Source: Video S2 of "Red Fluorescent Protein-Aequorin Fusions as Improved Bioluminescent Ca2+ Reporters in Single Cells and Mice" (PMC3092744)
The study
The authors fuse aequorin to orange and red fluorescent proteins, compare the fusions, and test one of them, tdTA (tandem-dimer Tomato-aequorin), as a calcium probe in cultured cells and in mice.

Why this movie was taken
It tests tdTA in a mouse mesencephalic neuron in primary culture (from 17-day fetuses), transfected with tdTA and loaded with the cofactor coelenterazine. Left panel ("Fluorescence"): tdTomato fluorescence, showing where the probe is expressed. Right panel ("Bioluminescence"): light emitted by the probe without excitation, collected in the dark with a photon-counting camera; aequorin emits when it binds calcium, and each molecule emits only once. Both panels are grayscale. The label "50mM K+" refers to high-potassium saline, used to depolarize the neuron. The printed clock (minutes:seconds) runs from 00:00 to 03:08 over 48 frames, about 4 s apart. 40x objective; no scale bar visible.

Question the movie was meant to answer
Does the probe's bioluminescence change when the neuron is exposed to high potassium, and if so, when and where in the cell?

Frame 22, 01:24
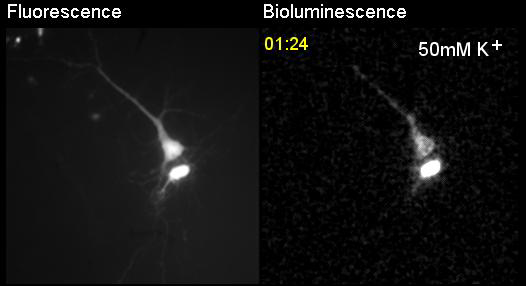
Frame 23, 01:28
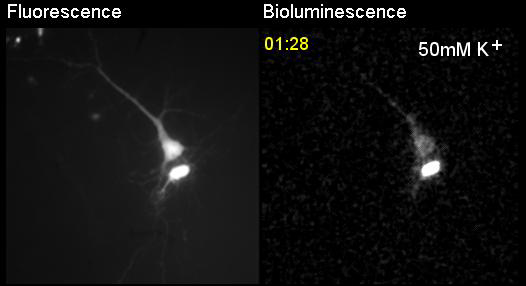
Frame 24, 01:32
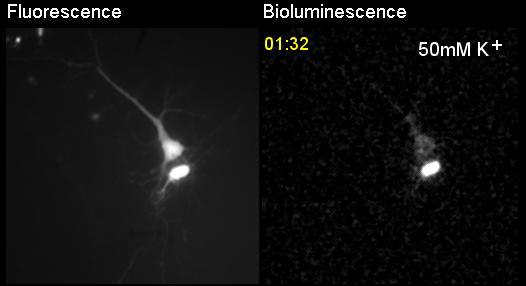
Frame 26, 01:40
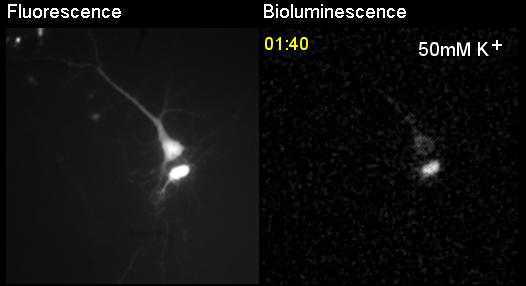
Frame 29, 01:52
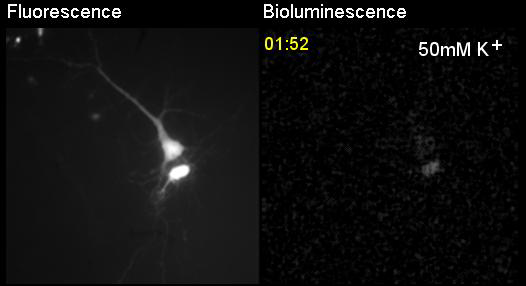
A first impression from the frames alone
The soma's decay becomes ring-shaped, with the probable nucleus dimming before its rim. Seen: the soma is nearly uniform at 01:04. A dim centre is clear by 01:32-01:40, and the last weak glow near 02:24 still looks ring-like, although tdTomato shows no central dip. Simple exclusion of the probe from the nucleus would have shown from the start. Inference: the nucleus may consume its charged probe faster, receive little fresh charged probe because the large fusion crosses pores slowly, or have lower calcium. Alternatively, late calcium entry may be confined to near the membrane. Known: calcium itself crosses nuclear pores readily, so a lasting calcium difference would be unexpected.

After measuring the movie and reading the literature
Parts of one stimulated neuron glow longer
In one of the two bright cells in this movie, the calcium-triggered glow lasts longer in two patches near the edge of the cell body than in its middle, giving a broken ring as it fades, but nothing shows that the dim middle is the nucleus.

What cannot be tested comes first: this movie has no nuclear or organelle marker, no optical section, a saturated peak (frames 18-21), and no second neuron movie. The cause is therefore open, and the claim concerns one neuron. The second bright cell in the field did not show it, nor did 3 measured HeLa areas in Video S1.

In that neuron the cell body does not fade evenly. With the centre placed from the tdTomato outline, the centre-to-surround light ratio was 0.98+-0.08 in pooled early frames and 0.41+-0.08 in pooled frames 27-38, falling steadily between. Fluorescence is brighter in the middle (1.24). Simulated uniform fading with shot noise never went below 0.67 in 4,000 runs. Slow and fast places chosen on half the frames kept their order on the other half, and the two maps correlated at 0.76.

The word "ring" goes too far. The upper and lower-left rim decay near 19 s; the right rim (10.7 s), centre (10.0 s) and dendritic neck (11.4 s) fade together. Those sectors were chosen after seeing a map, although the split-half test was not. Several measurements weaken the effect: moving the centre a few pixels gives late ratios from 0.32 to 0.98, a 1 px shift of the late frames gives 0.34-0.69, a restored offset gives up to 0.65, and an edge-distance measure was erratic. A drift of about 1 px does occur.

The biology changes accordingly. The neck has no nucleus, yet fades like the centre, so fast fading is not a signature of the nucleus. Early emission at the centre is not raised relative to tdTomato, giving no sign of faster nuclear consumption, although the saturated peak could hide it. I infer that some soma patches keep slightly higher calcium or more charged probe; membrane entry or slow organelle release could do this. An off-centre nucleus touching the right edge remains possible.

The source paper calls this movie only another example of depolarization, describes the probe as uniform in nucleus and cytoplasm, and plots whole-soma light for another neuron, whose late frames are mottled without comment. The nearest paper opened finds regional calcium differences in depolarized hippocampal neurons; another finds free exchange across the nuclear envelope. What is left as new is small: uneven late fading of a one-use probe within one soma. Raw counts with nuclear and mitochondrial markers in several neurons would settle it.

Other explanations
1. Nucleus consumes charged probe faster, with slow resupply. For: central position; the paper says the fusion fills nucleus and cytoplasm uniformly. Against: early ratio 0.98 is below the tdTomato ratio 1.24, neck equally fast. Untested: nuclear position, saturated peak, probe exchange. About 15%.
2. Lower nuclear calcium late on, with an eccentric nucleus reaching the right edge. For: central dip. Against: free nuclear exchange and matching decay in hippocampal neurons; neck equally fast. Untested: nuclear stain. About 15%.
3. Late entry confined near the membrane all round. For: bright upper and lower-left edges. Against: right edge is not slow. About 10%.
4. Noise, display clipping, small focus or position shift. For: dendrite peak moved about 1 px and the companion's centroid about 1 px; a 1 px shift can raise the late ratio to 0.69; offset gives 0.65. Against: uniform-decay null minimum 0.67; split-half agreement, although a steady drift would also repeat between odd and even frames. Combined shift plus offset was not run. About 15%.

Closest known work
Nearest: PMC9795003 (opened, passages). Cultured hippocampal neurons, fura-2, 50 mM KCl for 5 s: lower resting nuclear calcium (61 vs 85 nM), delayed nuclear rise, similar KCl peaks in nucleus, central and submembrane regions. Same: regional calcium differences within a depolarized soma. Left as new: only that a one-use aequorin probe, under continued K+, fades at different rates in different soma patches of one neuron.
PMC1950097 (opened, passages): calcium crosses the nuclear envelope freely, with no difference during decay; argues against a lasting nuclear deficit, on a sub-second uncaging time scale.
PMC3092744 (opened, source): same probe and stimulus; whole-soma trace.
PMC4537489 (opened, passages): calcium calibration of tdTA variants; no nuclear analysis in passages read.
PMC7660078 (opened, passages): Redquorin variants, neuronal network imaging; no nucleus/cytosol comparison in passages read.
Older nuclear-aequorin work is recalled only; search did not find it.

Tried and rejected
A check subtracted a background averaged over the whole frame including the fluorescence panel, giving impossible negative ratios; discarded and redone with local background. The edge-distance core/rim ratio was erratic, since it averages fast and slow rim sectors. The noise-only, uniform-decay null was rejected. A closed ring was rejected by sector. A general optical hole was not supported by the second cell or by 3 HeLa areas. The darkest disc was not used for headline numbers, to avoid selection bias.

